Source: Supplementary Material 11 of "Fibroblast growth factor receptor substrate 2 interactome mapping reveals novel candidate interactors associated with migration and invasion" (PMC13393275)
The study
The authors examine FRS2, a scaffold protein that binds fibroblast growth factor receptors and links them to downstream signalling, in human medulloblastoma (a childhood cerebellar tumour) cell lines. They study where it sits in the cell, which proteins it may associate with, and how its level relates to cell behaviour.

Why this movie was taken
It is part of the basic description of FRS2 in living cells. UW228 medulloblastoma cells stably overexpress FRS2 fused at its C-terminus to the fluorescent protein mNeonGreen (shown in grey) and a nuclear marker, mCherry-Nuc (red). Cells were plated on a collagen-coated surface (collagen IV in the methods, collagen I in a figure legend) in complete medium under regular growth conditions; no inhibitor or added growth factor is mentioned. Widefield, 40x objective, single panel, one image every 3 min; the printed clock runs from 0 to 192 min. Scale bar 25 µm. The file has no individual caption, so what sets it apart from the other movies in the set is not stated.

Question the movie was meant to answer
Where in the cell is tagged FRS2 found, and does its distribution change over time as the cells behave normally?

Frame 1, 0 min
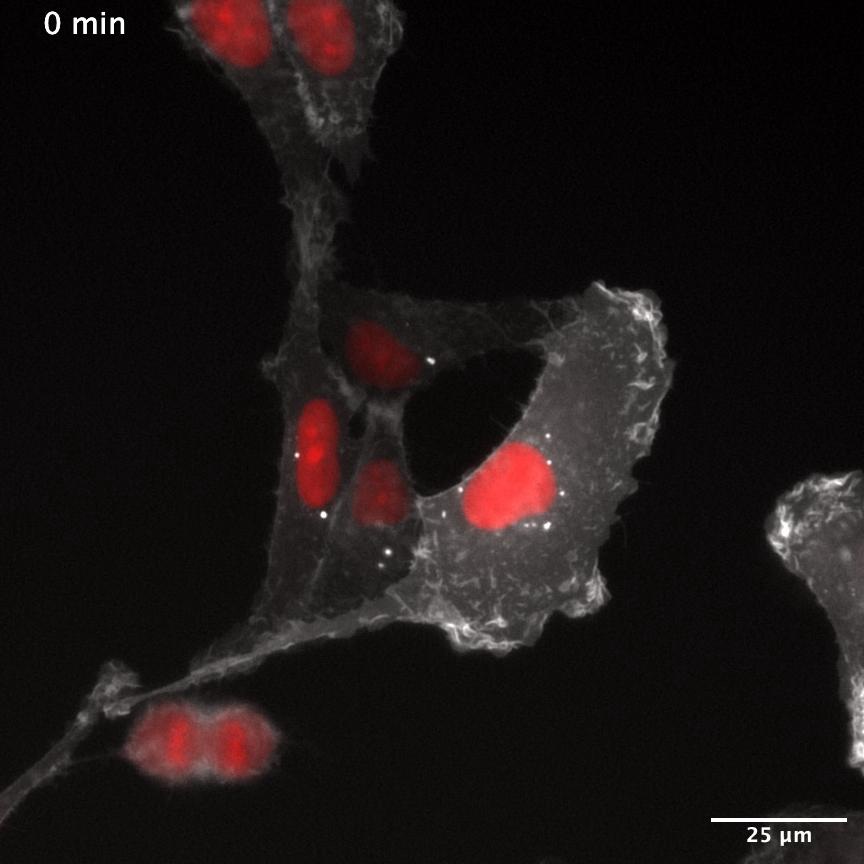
FRS2 is an adaptor that lets FGF receptors reach RAS-MAPK signalling. From other work, an N-terminal myristoyl group anchors it to membrane, its PTB domain binds the receptor, and its phosphorylated tyrosines recruit GRB2 and SHP2; in hepatoma cells the untagged protein sits mainly at the plasma membrane, with some vesicle-like cytoplasmic staining (PMC3250484). Tagging the C-terminus leaves the lipid anchor free, so FRS2-mNeonGreen should keep that preference, although overexpression may fill extra sites. The movie asks where this pool sits as cells move, touch and divide without added FGF.

FRS2 is already mainly at the cell surface. It outlines thin protrusions and cell contacts, and is strongest in the ruffled margins and short surface ridges of the large, spread cell. Folded membrane stacks signal in widefield, so brighter ruffles need not mean denser FRS2. Compact FRS2 puncta lie near several interphase nuclei; they are probably endosomes or lysosomes, but protein aggregates are possible. Expression differs among cells, with the large cell far brighter than its three close neighbours.

One rounded cell below the cluster is in late anaphase or early telophase: two parallel chromatin plates have separated and a furrow is cutting in between them. FRS2 is brightest along that furrow, roughly 1.5–2 times the signal at the cell's poles, as expected where the surface folds inward. mCherry-Nuc also fills the cytoplasm, as expected after nuclear envelope breakdown, so its return to nuclei will report envelope resealing and restored import.

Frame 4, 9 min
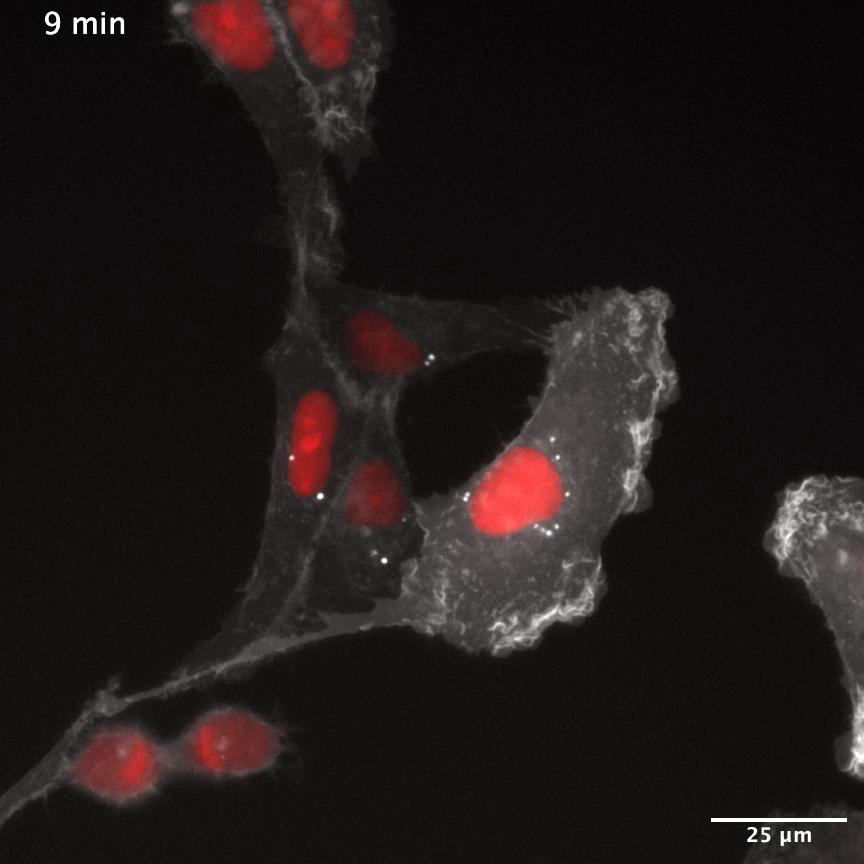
The dividing cell finishes furrowing within the first 3 min, then stays joined by a narrow intercellular bridge while its daughters move apart. A contracting actomyosin ring probably drove that fast step. The chromatin plates separate slightly further early on, then hold their spacing as the cell bodies keep spreading outward, leaving each plate close to the bridge. mCherry-Nuc still fills both daughters' cytoplasm, so nuclear import has not visibly recovered. FRS2 outlines their surfaces and fine outer fibres, and by 9 min a small internal FRS2 focus lies beside each plate, on the side away from the bridge. These foci are probably membrane traffic regathering near the centrosome, though a widefield view cannot exclude overlying surface membrane.

The large cell keeps remodelling its ruffles at its outer margins, and FRS2 follows those folds. A ruffled knob on the long process toward the daughters collapses progressively. The interphase puncta shift and regroup but remain near nuclei, consistent with vesicles without proving it.

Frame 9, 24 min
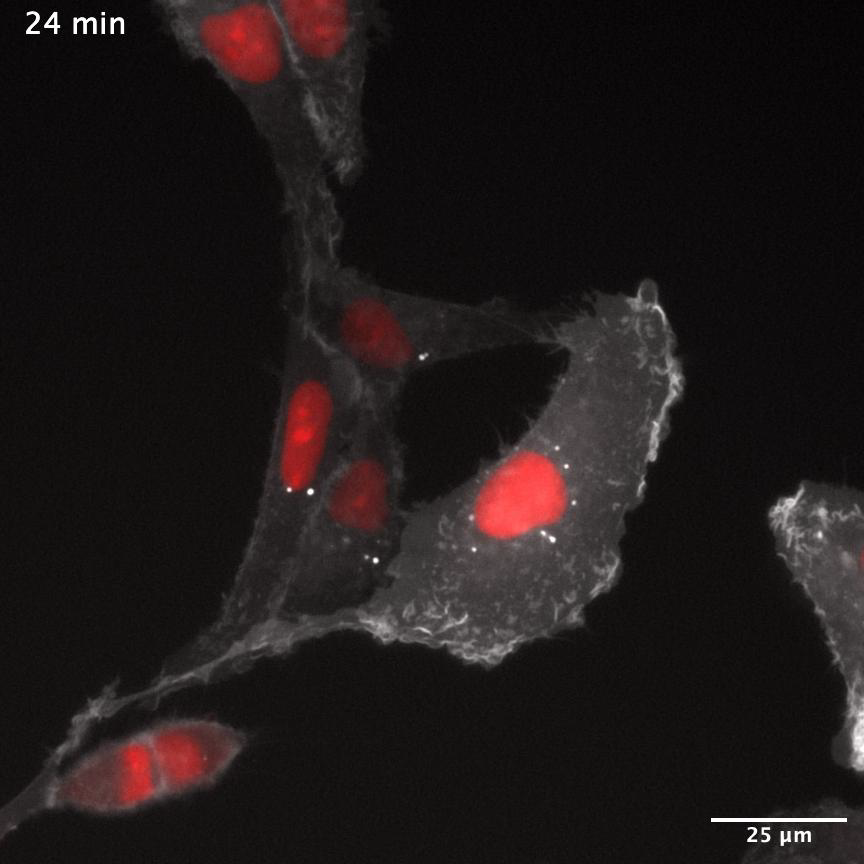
The daughters come back together: from 12 to 15 min the narrow bridge region closes up, and by 18 min they meet along a flat face. Adhesion and spreading probably pull them together. FRS2 marks this face as a continuous line, which argues against furrow regression; two apposed membranes seen edge-on can explain its brightness. Abscission cannot be judged. Their nuclei now lie against the new contact. mCherry-Nuc stands out more clearly in both from 18 min, so import has probably begun, though cytoplasmic signal persists. The daughter farther from the large cell keeps a narrower and brighter nucleus; in the nearer daughter the plate has become a broad, dimmer disc, either because its chromatin is opening or because the plate has turned face-on.

The large cell trades thick ruffle stacks for a thinner rim and scattered surface ridges, while a smooth lamella advances several micrometres toward its small neighbour. FRS2 stays on the membrane throughout, so its pattern follows surface shape. The knob on the long process regrows from 15 min and then spreads, so its earlier collapse was one phase of ruffling. In the elongated neighbour, one FRS2 punctum slides along the nucleus to its tip, which fits a transported vesicle.

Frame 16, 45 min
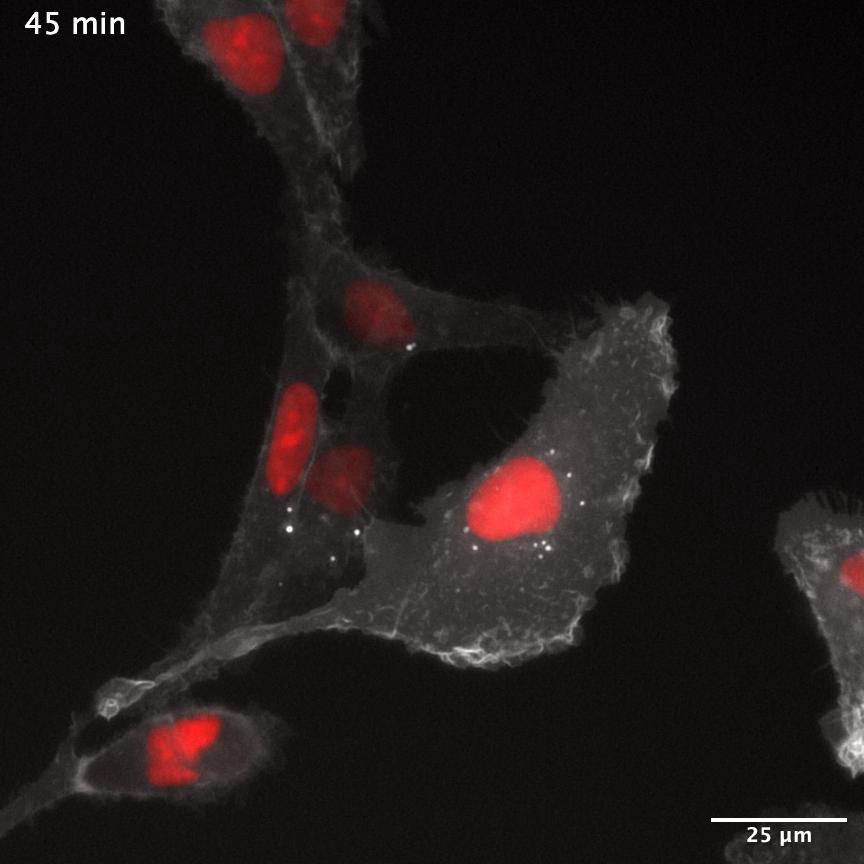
The daughters press so closely together that the boundary between them drops out of view and then returns. The FRS2 line between the nuclei is still present at 27 min, fades around 30 min and cannot be seen at 36 min, when the nuclei form a lobed mass inside one continuous FRS2 outline. A faint line comes back from 39 min, and by 45 min it curves obliquely across the chromatin mass. This fits one daughter sliding over the other, because widefield shows an upright boundary well and a tilted one poorly. Furrow regression would also merge the outlines, but would not readily restore a boundary between the nuclei. mCherry-Nuc has largely cleared from the cytoplasm and concentrated in the nuclei, showing that nuclear import has recovered, while the pair spreads a fringed margin.

The large cell's smooth lamella advances about 5 µm further toward its small neighbour, probably driven by actin assembly. Its long process ends in a ruffled knob, now separated from the process beyond. FRS2 stays on membranes throughout; in the elongated neighbour, its puncta leave the nuclear tip and line up along the cell axis, consistent with vesicles moving on microtubules.

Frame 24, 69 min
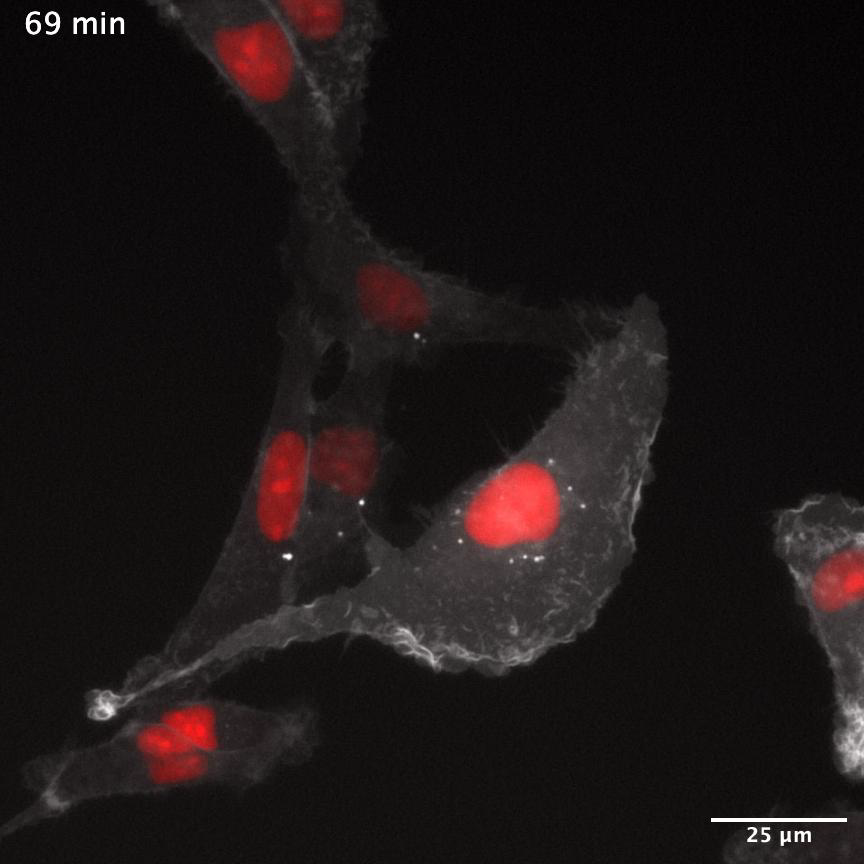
The divided pair again shows a clear boundary, as two overlapping cells would. From 48 min FRS2 lines a smooth arc that runs between the nuclei and curves round the daughter nearer the large cell, with one nucleus inside it and one outside. The arc flattens as the pair lengthens in opposite directions, from roughly 38 to 54 µm, and is a thinner line by 69 min. A membrane fold cannot be strictly excluded, but an arc that lasts through 69 min makes a separate daughter much more likely. The chromatin-filled nuclei remain lobed, three lobes in all, probably two belonging to the outer daughter's bent nucleus.

In the elongated neighbour, the nucleus travels about 9 µm along the cell axis while the small neighbour's nucleus shifts slightly the other way. Cytoskeletal forces probably move it. The FRS2 puncta stay ahead of it and draw together, as vesicles near the centrosome might.

The large cell's smooth lamella stalls, then narrows into a taper by 69 min, while ruffles flare and subside along its lower margin and its outer edge rounds. FRS2 follows these changing membranes without visibly shifting to another compartment.

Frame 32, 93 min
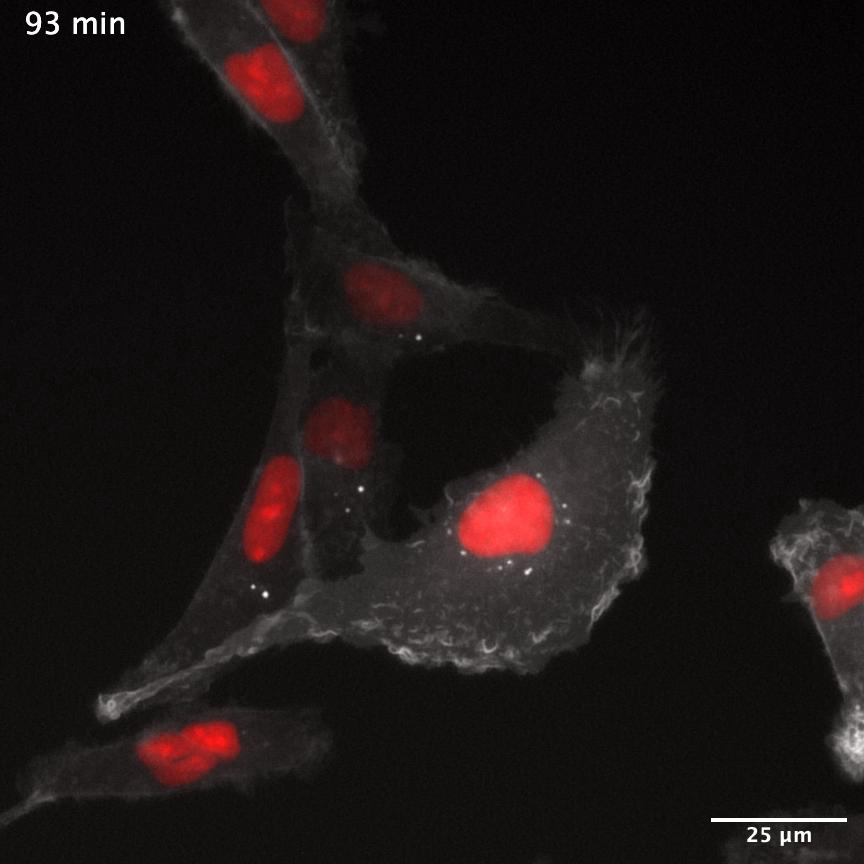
The large cell pulls in the arm beside its upper neighbour while rebuilding the lamella it had narrowed. From 78 min the lamella broadens again toward the small neighbour, so its earlier taper was a pause. After about 81 min the arm shortens by roughly 10 µm, leaving a fan of thin FRS2-lined strands. These are probably retraction fibres, left where adhesions hold while actomyosin pulls the cell body back. FRS2-bright folds flare briefly on the inner edge beside the nucleus at 75 min and subside by 81 min. Longer curved ridges rise along the lower margin by 90 min and largely break up within 3 min, as dorsal ruffles would. The long process's terminal knob collapses again.

In the elongated neighbour, the nucleus moves another 5 µm along the cell axis, opposite to the small neighbour's. The two FRS2 puncta ahead of it, too close to tell apart at about 69–75 min, come apart again by 78 min. Two were seen to converge, so simple separation explains this better than fission.

The divided pair forms a smooth spindle with rearranged, still lobed nuclei. The FRS2 boundary between them is strong at 81–87 min and thinner, but still present, at 93 min, which supports two daughters.

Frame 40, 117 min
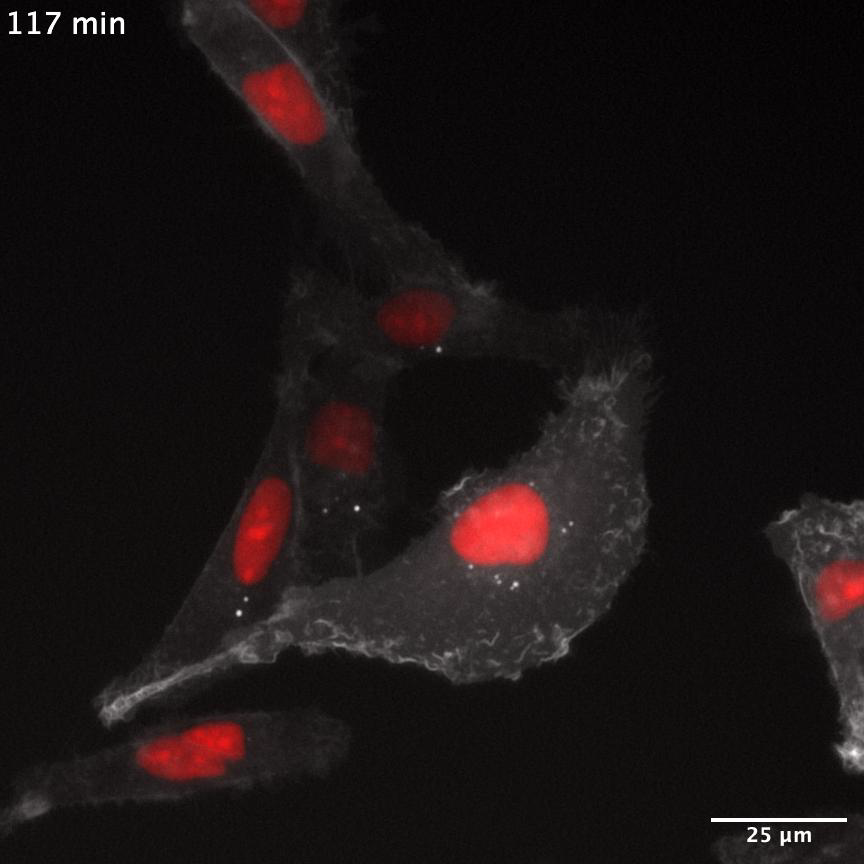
The large cell withdraws its rebuilt lamella and ruffles again beside its nucleus. The lamella narrows to a point by 105 min, and by 114 min a single thin FRS2-lined strand remains toward the small neighbour, probably a retraction fibre still held by an adhesion. FRS2-bright folds rise by 114–117 min on the stretch of inner edge that flared at 75 min, so this patch ruffles in repeated bursts. Local Rac-driven actin assembly could explain them, though nothing here reports Rac or actin. FRS2 again follows the folding membrane.

The topmost cell shifts its front from the elongated neighbour onto the upper neighbour, and a small gap opens behind it by 117 min; its nucleus moves about 5 µm toward the cluster. The upper neighbour's nucleus moves about 7 µm toward the large cell's arm, nearly all after 108 min, gaining on its FRS2 punctum. In the elongated neighbour, the brighter punctum approaches the nuclear tip by 102 min and moves away by 114 min as the nucleus continues its slow advance. This back-and-forth motion fits vesicle transport better than immobile aggregates.

The divided pair extends its blunt end about 3 µm. Its nuclei stay lobed, and the FRS2 boundary between them is faint, visible at 93–102 min and again as a trace at 117 min, as expected if it lies nearly flat.

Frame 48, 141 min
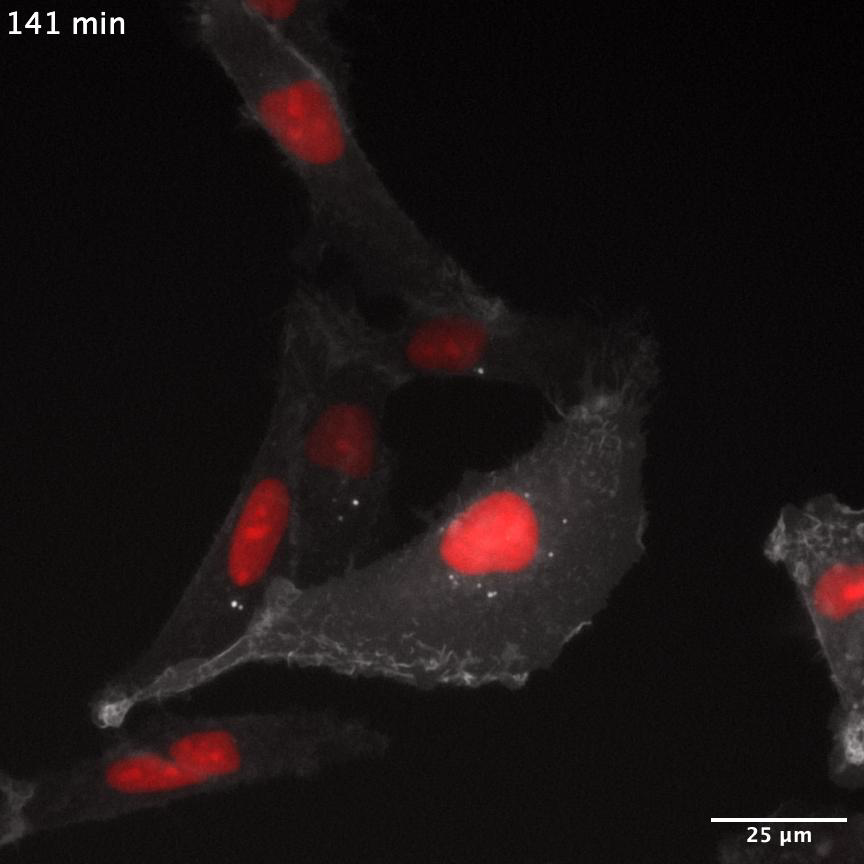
The large cell becomes quieter along its outer side while membrane folding persists along its lower margin. The folds beside its nucleus subside by about 132 min, and the strand toward the small neighbour is lost, as when a retraction fibre detaches. By 141 min FRS2 outlines a smoother outer edge, while its bright ridges remain below and a compact ruffled knob re-forms at the tip of the long process. FRS2 brightness again tracks local folding, probably shifting with actin activity.

The upper neighbour's nucleus moves another 7–8 µm toward the large cell's arm with its FRS2 punctum still ahead, as a vesicle near a leading centrosome might be. The elongated neighbour's nucleus stalls, yet its two puncta change places and draw together, so their motion does not depend on nuclear displacement.

The divided pair lengthens further and its chromatin resolves into two overlapping oval nuclei pulling apart. From 138–141 min a bright FRS2 line crosses obliquely between these nuclei. One nucleus lies on each side of it, which favours two daughters whose shared boundary has turned upright again.

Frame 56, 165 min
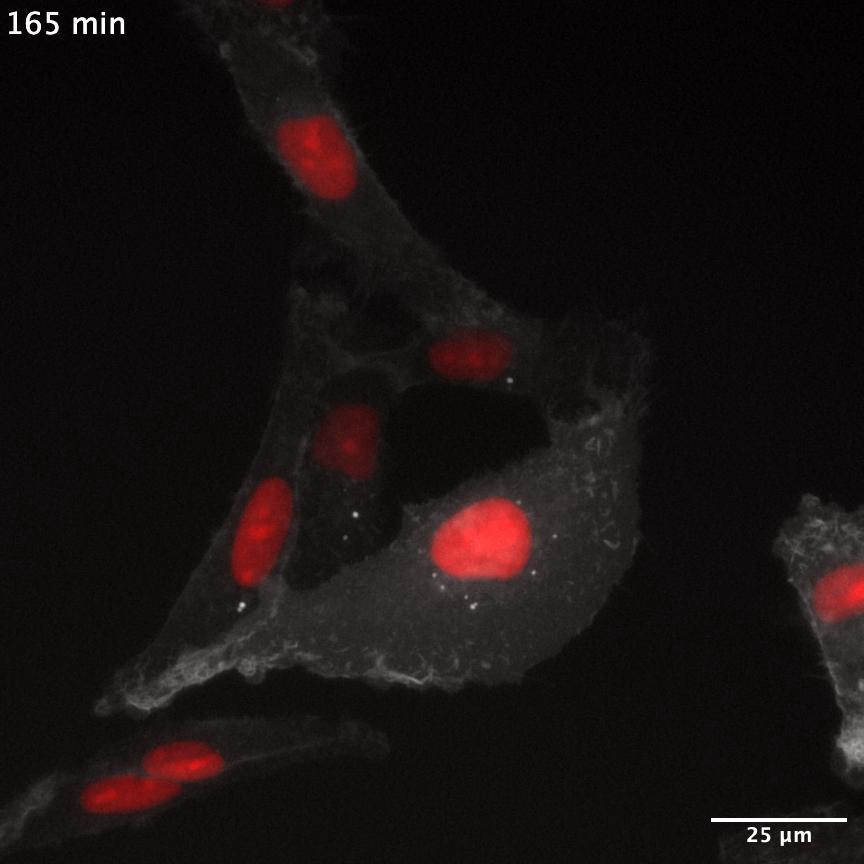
The large cell unpacks the ruffled knob on its long process and rebuilds it as a broader, folded lamella. FRS2 outlines small rings in the knob at 144 min. They stretch along the process by 150 min and are gone by 156 min, after which the process widens without getting much longer. The rings are probably curled ruffles; some could be macropinocytic cups, but nothing here tests fluid uptake. A ruffle beside the nucleus rises by 153 min, runs along the inner edge at 156–159 min and subsides by 165 min, while the lower-margin ridges thin. FRS2 stays on these membranes as they change shape.

The divided pair's nuclei are now two clearly separate ovals, about 12 µm apart, and both move about 5 µm away from the blunt end. From 150 min the FRS2 line that passes between them extends lengthwise toward the blunt end and persists. A continuous boundary with one nucleus on each side makes two elongated, side-by-side daughters by far the likeliest reading.

The topmost and upper cells' nuclei advance about 7 and 5 µm, the latter still behind its punctum. In the elongated neighbour, the puncta separate and rejoin beside a stationary nucleus, again as mobile vesicles would.

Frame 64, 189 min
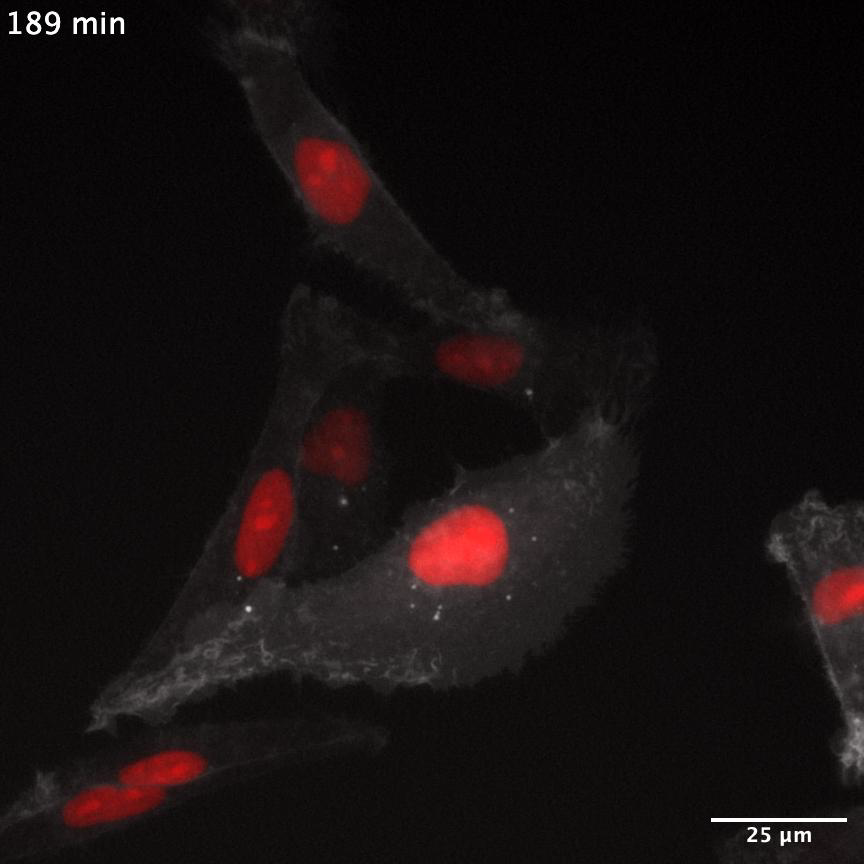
The large cell appears to shift its body toward its long process. Its nucleus, which crept about 8 µm that way between 69 and 165 min, covers another 4 µm in only 24 min, and the perinuclear FRS2 puncta travel with it. Meanwhile its outer margin turns from smooth to finely serrated and draws in slightly, as a retracting edge held at adhesions would. Fewer FRS2 ridges remain over the cell surface. The process rebuilds its bright knob by 168 min, curls its tip into an FRS2-lined loop at 171–177 min, then flattens into a broad, ridged lamella by 189 min. Actin assembly probably drives this protrusion and actomyosin the pull at the opposite edge, but neither is labelled.

The topmost cell's nucleus advances another 5 µm while its body narrows, widening the gap beside the elongated neighbour. That neighbour's paired puncta separate by about 6 µm, one reaching the nuclear tip, which again favours mobile vesicles.

The divided pair's nuclei move about 4 µm away from the blunt end with unchanged spacing, and the FRS2 line still runs lengthwise between them, so the two daughters travel together. FRS2 stays on surface membrane and puncta, with no visible change of compartment.

